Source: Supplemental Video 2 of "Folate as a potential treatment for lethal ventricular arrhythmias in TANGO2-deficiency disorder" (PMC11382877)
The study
The authors reprogram cells from two patients with TANGO2-deficiency disorder, an inherited disease with episodes of dangerous heart rhythm, into induced pluripotent stem cells, differentiate these into cardiomyocytes (iPSC-CMs), and compare them with matched cells in which normal TANGO2 is restored.

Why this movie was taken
It is part of the basic description of the cell lines. It shows TAN016 iPSC-CMs (patient line, homozygous deletion of TANGO2 exons 3-9) after replating and infection with Ad-GFP, an adenovirus expressing GFP that serves as the infection control for cells given normal TANGO2. The picture is a single greyscale transmitted-light view that looks like phase contrast; no fluorescence channel is evident, so GFP is not reported here. Black bars flank the image. No clock or scale bar is visible, and frame interval and magnification are not stated. The file has 938 frames, only about 402 of them distinct, so many frames are repeats.

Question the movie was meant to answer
Do these replated cells show any movement of their own, and if so where in the field and with what timing?

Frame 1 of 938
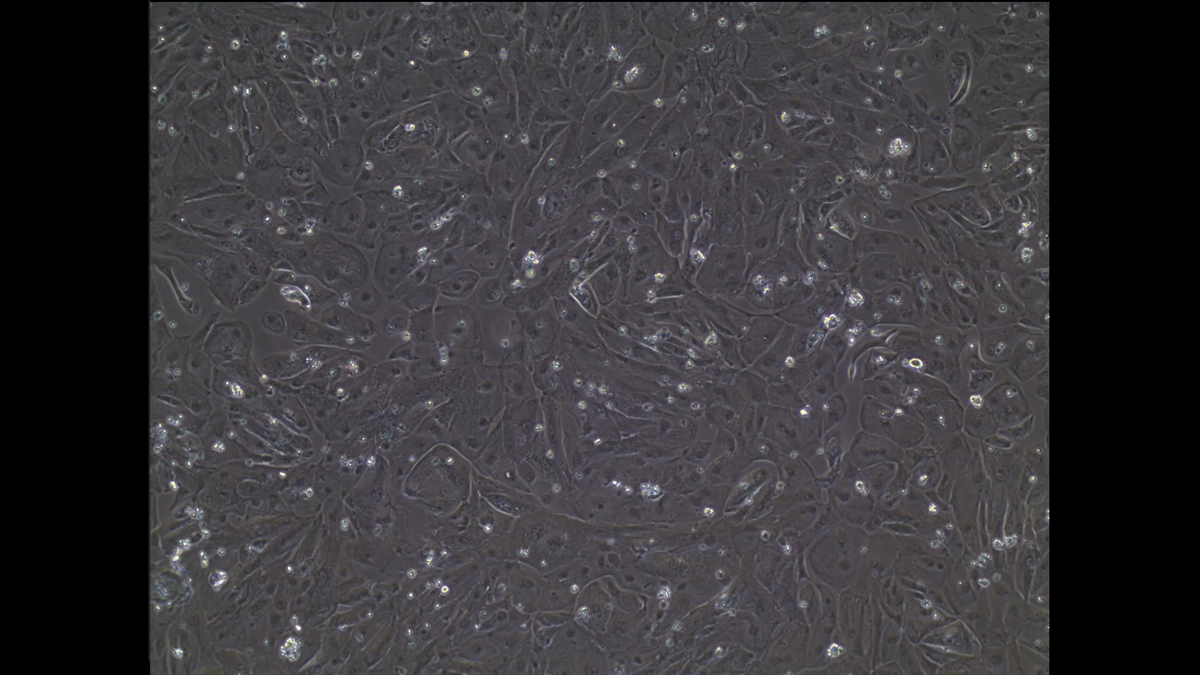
These patient-derived cardiomyocytes have reattached after replating and spread into an almost continuous sheet. Broad, flat cells with visible nuclei meet edge to edge, and narrower cells lie in aligned bundles between them. A few cell-free gaps remain, as in the close-up, so contact is extensive but incomplete. Phase contrast cannot say which cells are cardiomyocytes; some of the flat ones could be non-myocytes. The bright, rounded bodies are probably dead or loosely attached cells and debris left from replating, perhaps with some toxicity from infection.

In other iPSC-CM cultures, immature myocytes depolarize spontaneously. Each action potential admits calcium through L-type channels, the sarcoplasmic reticulum releases more, and sarcomeres shorten. Gap junctions pass the depolarization on, so a well-coupled sheet twitches almost together, whereas poorly coupled islands keep their own rhythms.

These cells lack normal TANGO2, a protein linked to lipid metabolism whose exact role is still debated, and Ad-GFP does not replace it. The movie asks whether they still beat, and whether neighbours beat together. A single frame shows an attached, spread population that could transmit a beat, but not whether any cell contracts. Brief, repeated tugging that returns to its starting position would indicate beating; slow, one-way displacement would suggest migration or drift.

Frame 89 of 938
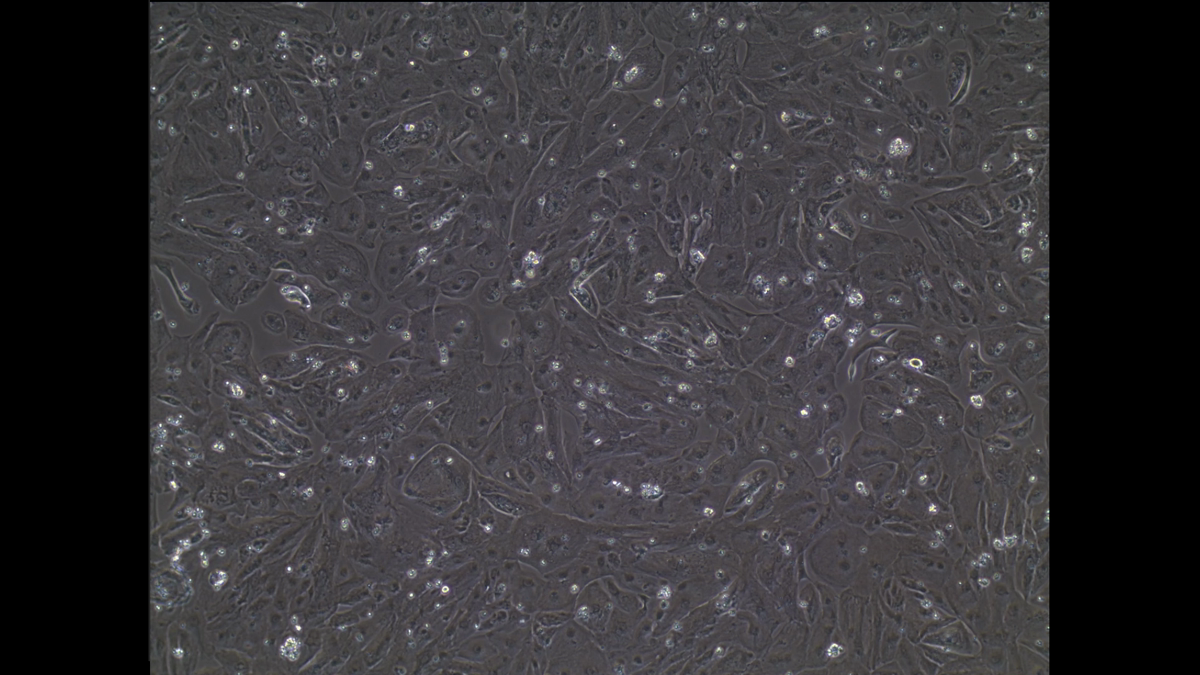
The myocytes beat once in this interval. After a still start, many cells across the sheet shorten abruptly at about frame 63, hold near peak until about frame 83, and are roughly halfway back by frame 89. Each moves only about a pixel or less, so the beat is easily missed when still moments are compared. Slender parallel cells beside the large rounded cell are drawn along their length, and cells on either side of them converge on a point between. The flat patch below the central aligned bundle turns more mottled as it contracts.

The shared onset suggests that one depolarization reached the cells almost together, probably through gap junctions; neither voltage nor calcium is reported here. The field as a whole does not shift, and neighbouring cells move in different directions, so a knock to the dish would not explain it. The most spread flat cells move little and may be non-myocytes. So patient cells without normal TANGO2 can contract without pacing that we can see. One beat does not yet give a rhythm.

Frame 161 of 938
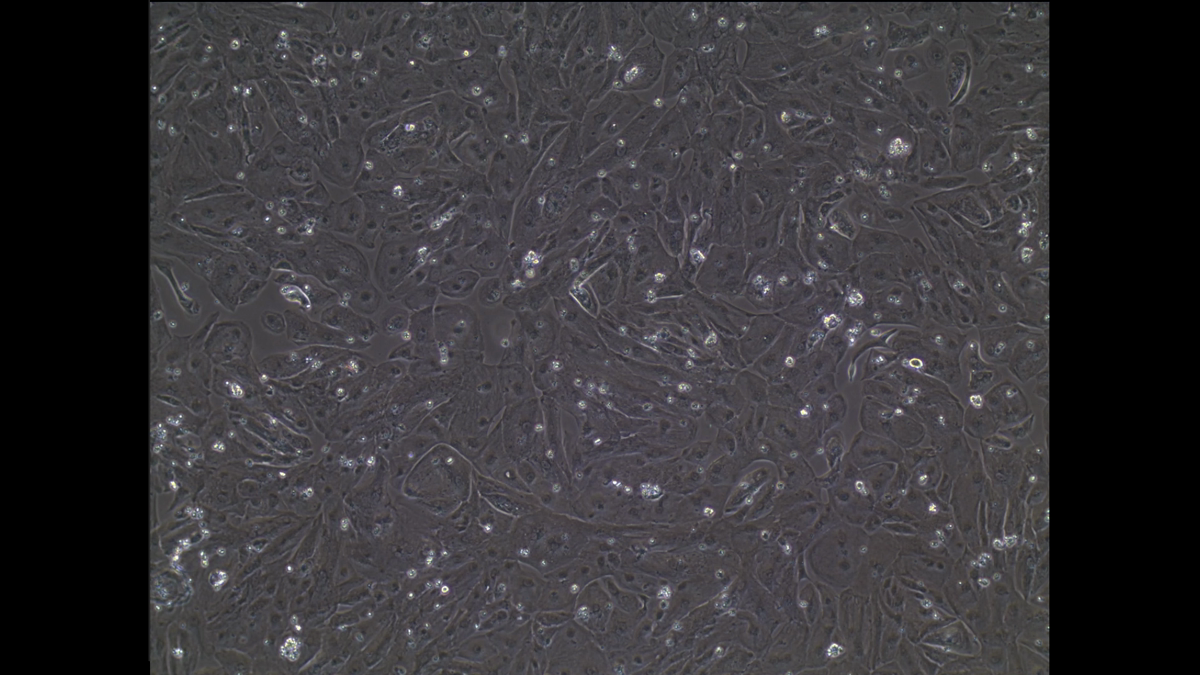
The myocytes finish relaxing from their first beat. The shortened cells are below half of their peak displacement by about frame 91 and back at rest by about frame 107, some 45 frames after the beat began. Many then overshoot very slightly the other way until roughly frame 125, as a stretched elastic layer might recoil. The mottling in the flat patch below the aligned bundle fades over the same time, which fits a thickened cell flattening out.

The return to the starting position separates this from migration or drift. In other cardiomyocytes, relaxation follows as calcium is pumped back into the sarcoplasmic reticulum and extruded from the cell; that is probably what happens here, although calcium is not imaged. Relaxation takes much longer than the abrupt upstroke, and some sites are slower than others, perhaps because their loads or attachments differ.

The sheet then rests to frame 161 with no second beat, so the pause between beats is longer than the beat itself.

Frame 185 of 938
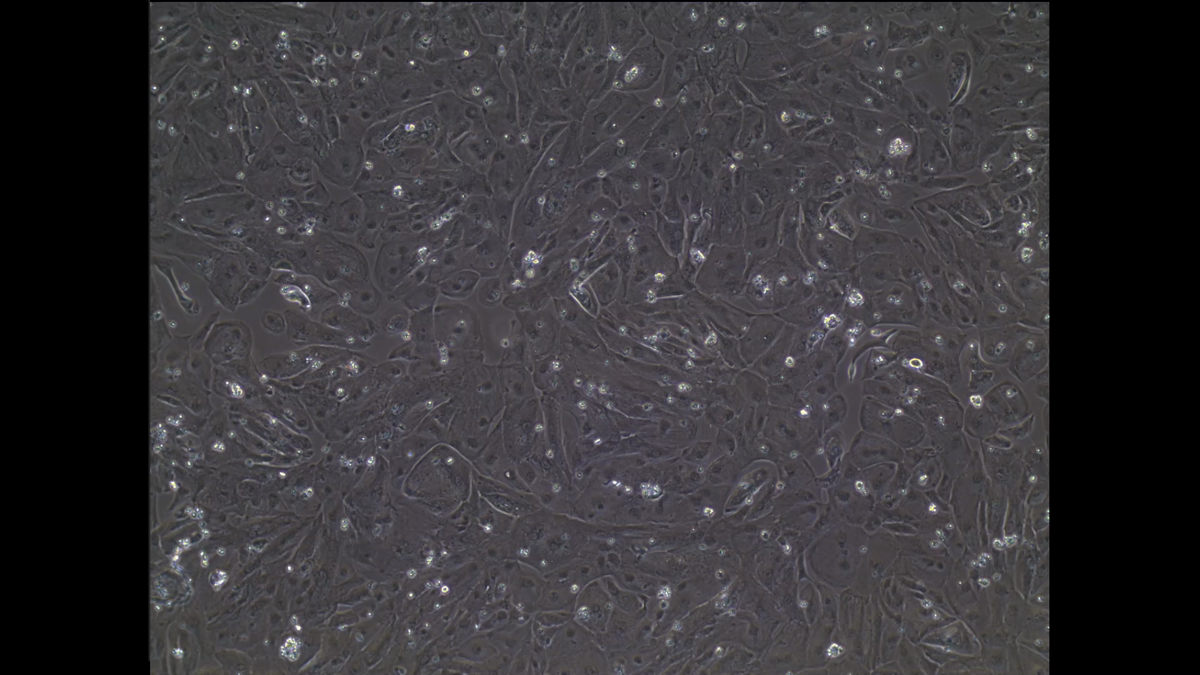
The myocytes rest throughout this short interval. None of the cells that shortened in the earlier beat moves in its beating direction, from the slender cells beside the large rounded cell to the cells along the cell-free channel. The bright bodies lying on them stay at their resting positions.

This is a pause between beats, since the same cells contracted about 100 frames earlier and have fully relaxed. They are probably between depolarizations, with low cytosolic calcium and sarcomeres at resting length, though neither is measured. The interval is much shorter than the pause so far, so it gives no rate, and nothing in it separates the effect of TANGO2 loss from ordinary diastole.

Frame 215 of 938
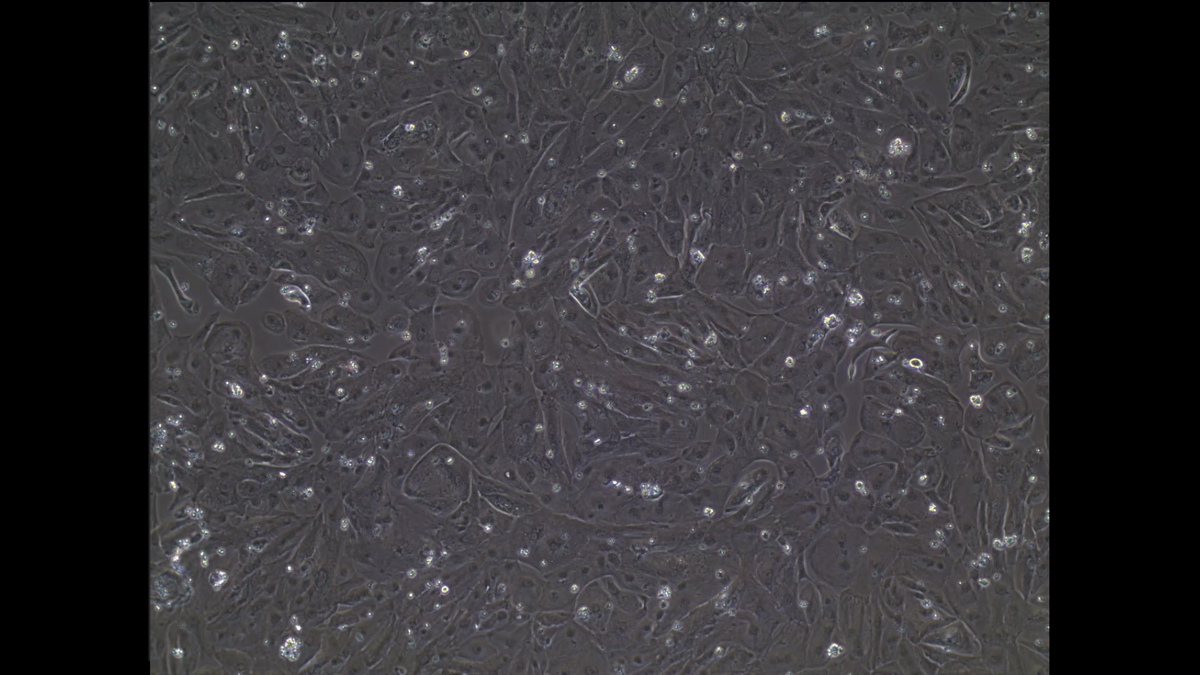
The myocytes are still resting, and by frame 215 the pause has lasted about 150 frames since the first beat began. No coordinated shortening occurs. The slender parallel cells, the large rounded cell and the aligned bundle keep their resting positions.

One small spot is an exception. On the flat cell below the aligned bundle, a bright body and the granular material beside it creep slightly from about frame 195, in much the same direction as during the beat, while the rest of the sheet stays still. A local, non-propagating contraction, such as one driven by calcium release within a single cell, could do this, but drifting debris could too. If it was a contraction, it did not spread, so it was either too weak or too poorly coupled to excite the neighbours.

The long quiet elsewhere is diastole, not a lack of contractile ability, because these cells have already shortened and recovered.

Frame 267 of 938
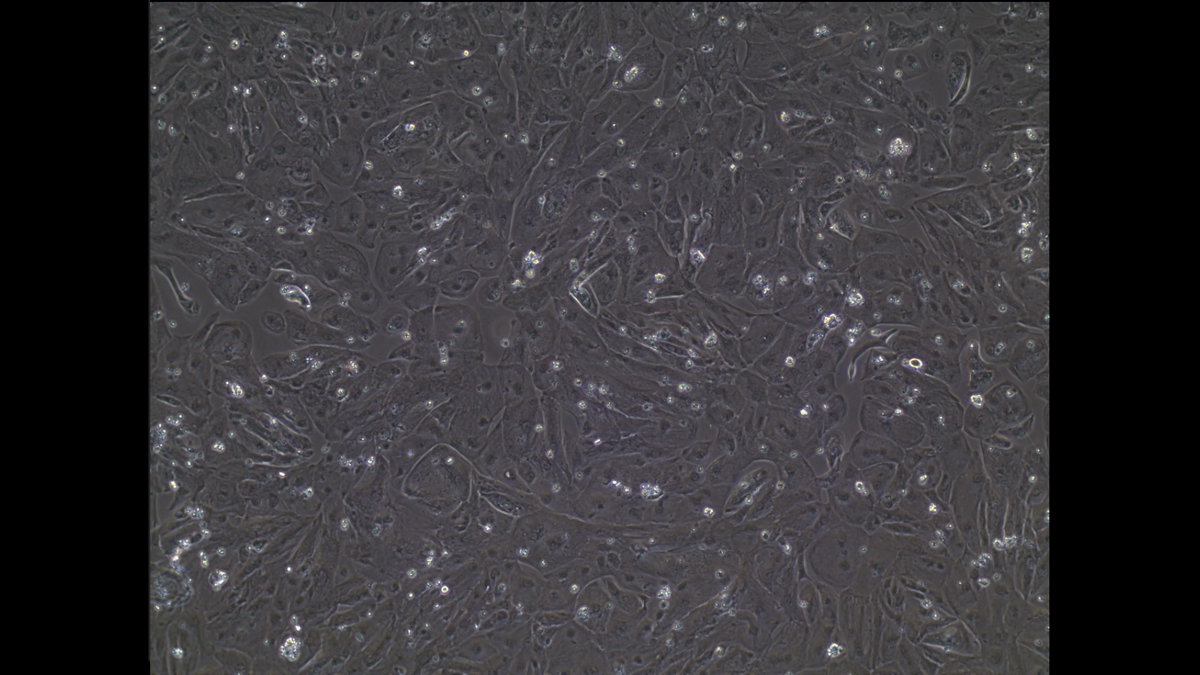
The myocytes beat a second time. Many cells across the sheet shorten at about frame 219, stay near peak until about frame 239, fall below half by frame 247 and are back at rest by about frame 261. Onset to onset, this comes 156 frames after the first beat.

The second beat closely repeats the first: the same cells move in the same directions by nearly the same amount. The slender parallel cells are drawn along their length, the flat patch below the aligned bundle becomes mottled, and bright bodies attached to contracting cells are carried along and returned. Such reproducibility points to fixed contractile cells triggered by a common depolarization, most likely through gap junctions, and argues against drift or chance image change.

Cells separated by non-moving flat cells still start together to within about one camera refresh. That suggests electrical coupling across the layer, though which cells carry the signal cannot be seen.

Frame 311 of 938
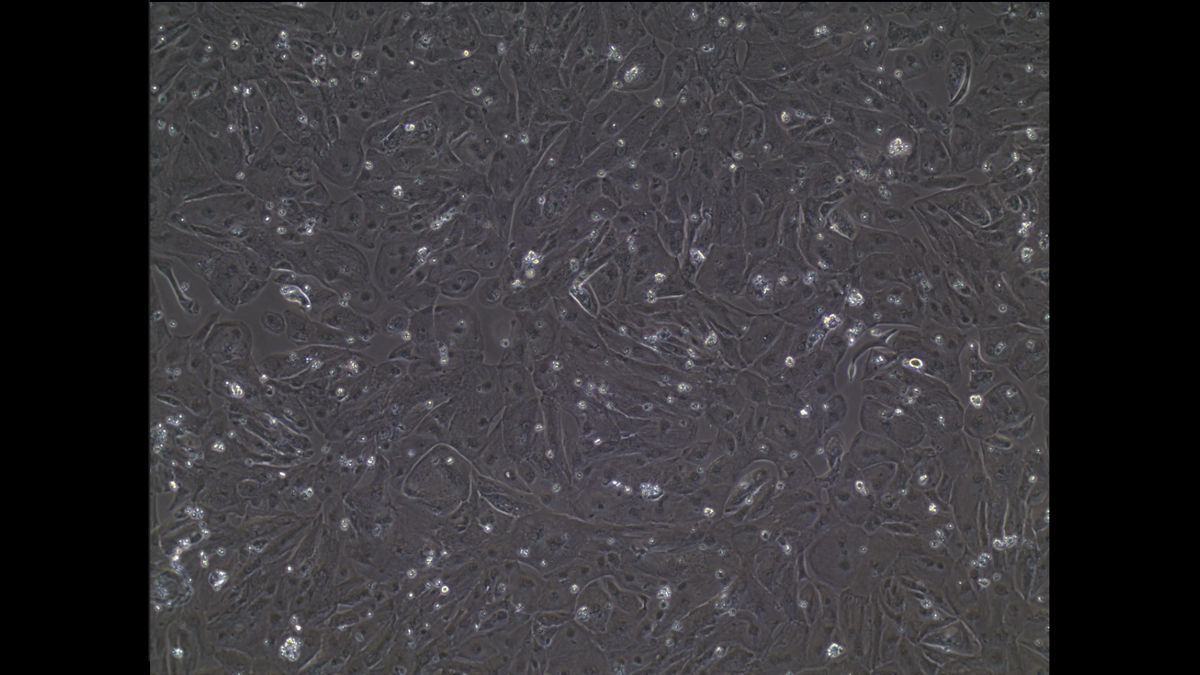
The myocytes complete recovery from the second beat and return to rest. Just after relaxing, many sites overshoot slightly past their resting positions at about frames 271–277 and settle by about frame 289, much as they did after the first beat. A small recoil that recurs at the same phase is probably mechanical, as attachments and stretched neighbours pull the layer back to balance.

No new shortening follows to frame 311. Beside the narrow cell-free channel, the curved, slender cells with free edges and the oval cell with refractile contents lie at their resting positions; both had moved during the beat. The broad flat cells there moved much less, which would fit non-myocytes being tugged passively or myocytes spread too firmly to shorten.

The sheet is again in diastole, and its adhesions have held through two beats without visible retraction.

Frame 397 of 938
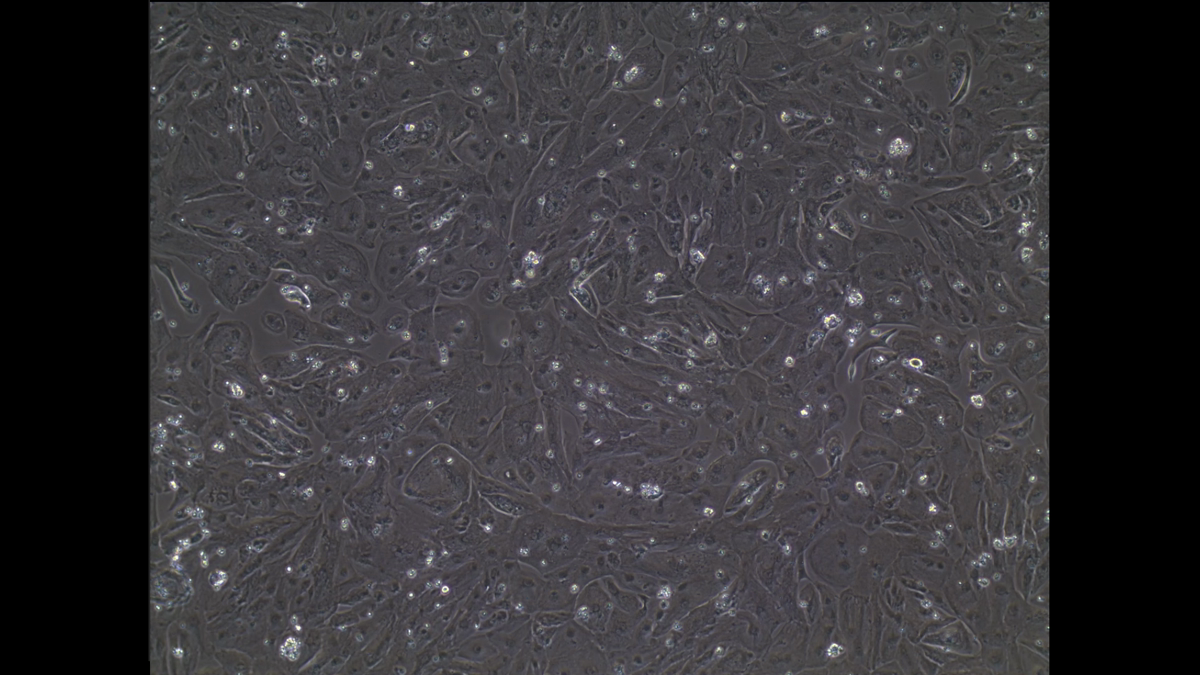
The myocytes rest for most of this interval and then beat a third time at about frame 375, again 156 frames after the previous beat. They are near peak from about frame 383 to 395 and already relaxing at frame 397. Three beats with two equal intervals make this a rhythm, and the pattern of movement repeats too.

Beside the narrow channel, the oval cell with refractile contents is pulled along the channel edge, and the curved, slender cells shift with it. The very broad cell with a dark nuclear region hardly moves. Cytoplasm looks crisper across many cells at frame 397 because they are still partly shortened, though image sharpness may add to it.

A pacemaking depolarization probably recurs in some of these immature myocytes and is passed to the rest. Its source cannot be named, since all sites start within about one camera refresh. During the earlier pause, a granular cell away from the channel also stirred weakly on its own at about frames 319–335; such a local movement did not trigger the sheet.

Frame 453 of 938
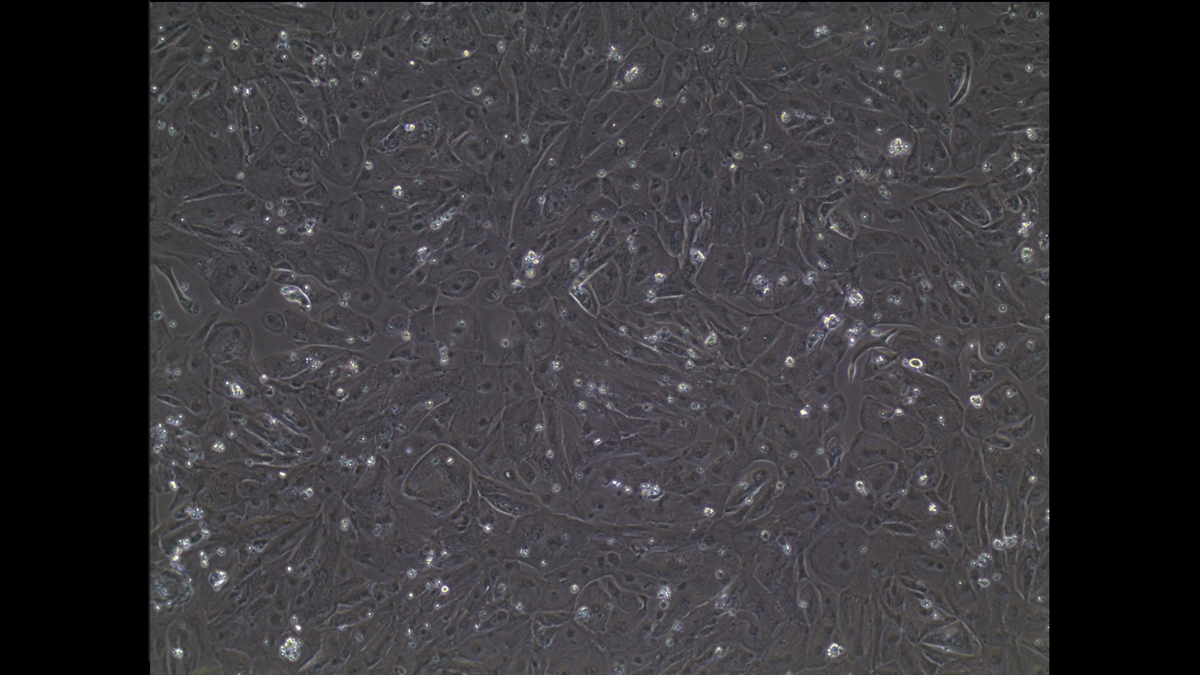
The myocytes relax from the third beat. Displacement falls below half by about frame 403 and reaches rest by about frame 417, with the same slight overshoot as before, and the sheet then stays still to frame 453.

The small flat area between the slender cells and the fan loses its dark internal texture during this relaxation. This area changes with every beat so far and returns afterwards, so the fade fits a shortened, thickened cell spreading back to resting length. The slender cells beside it slide back along their axis over the same time, and bright bodies attached to contracting cells return to their resting places.

Relaxation again takes about 45 frames from the onset of the beat and follows nearly the same course each time. That steadiness suggests that calcium removal and elastic recoil, the probable drivers, did not change noticeably between these beats.

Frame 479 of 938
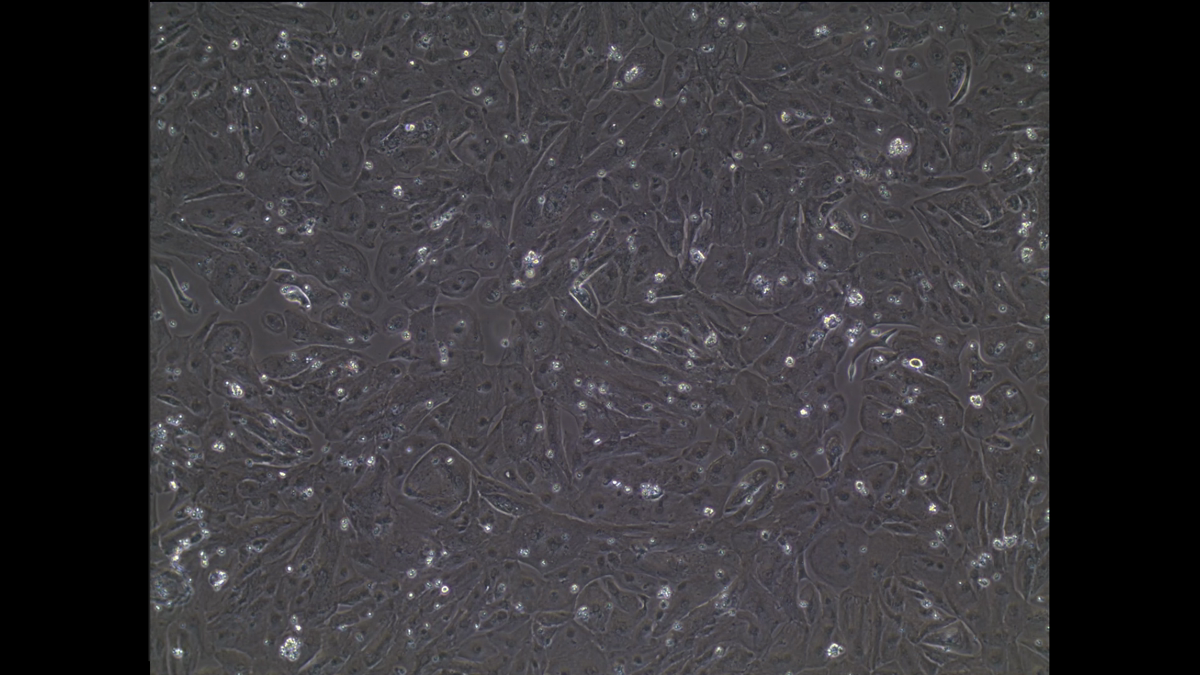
The myocytes are at rest through this short interval. The slender parallel cells, the fan and the large rounded cell with its spindle-shaped neighbour sit at their resting positions, and the small flat area between the slender cells and the fan keeps its smooth resting texture.

This stillness falls where the rhythm would put it. The third beat began about 80–100 frames earlier, and previous beats were 156 frames apart, so the sheet is in mid-diastole. The myocytes are probably slowly depolarizing toward their next action potential, but transmitted light cannot show that. Around halfway through the movie, the culture has contracted three times with no extra sheet-wide beat between.

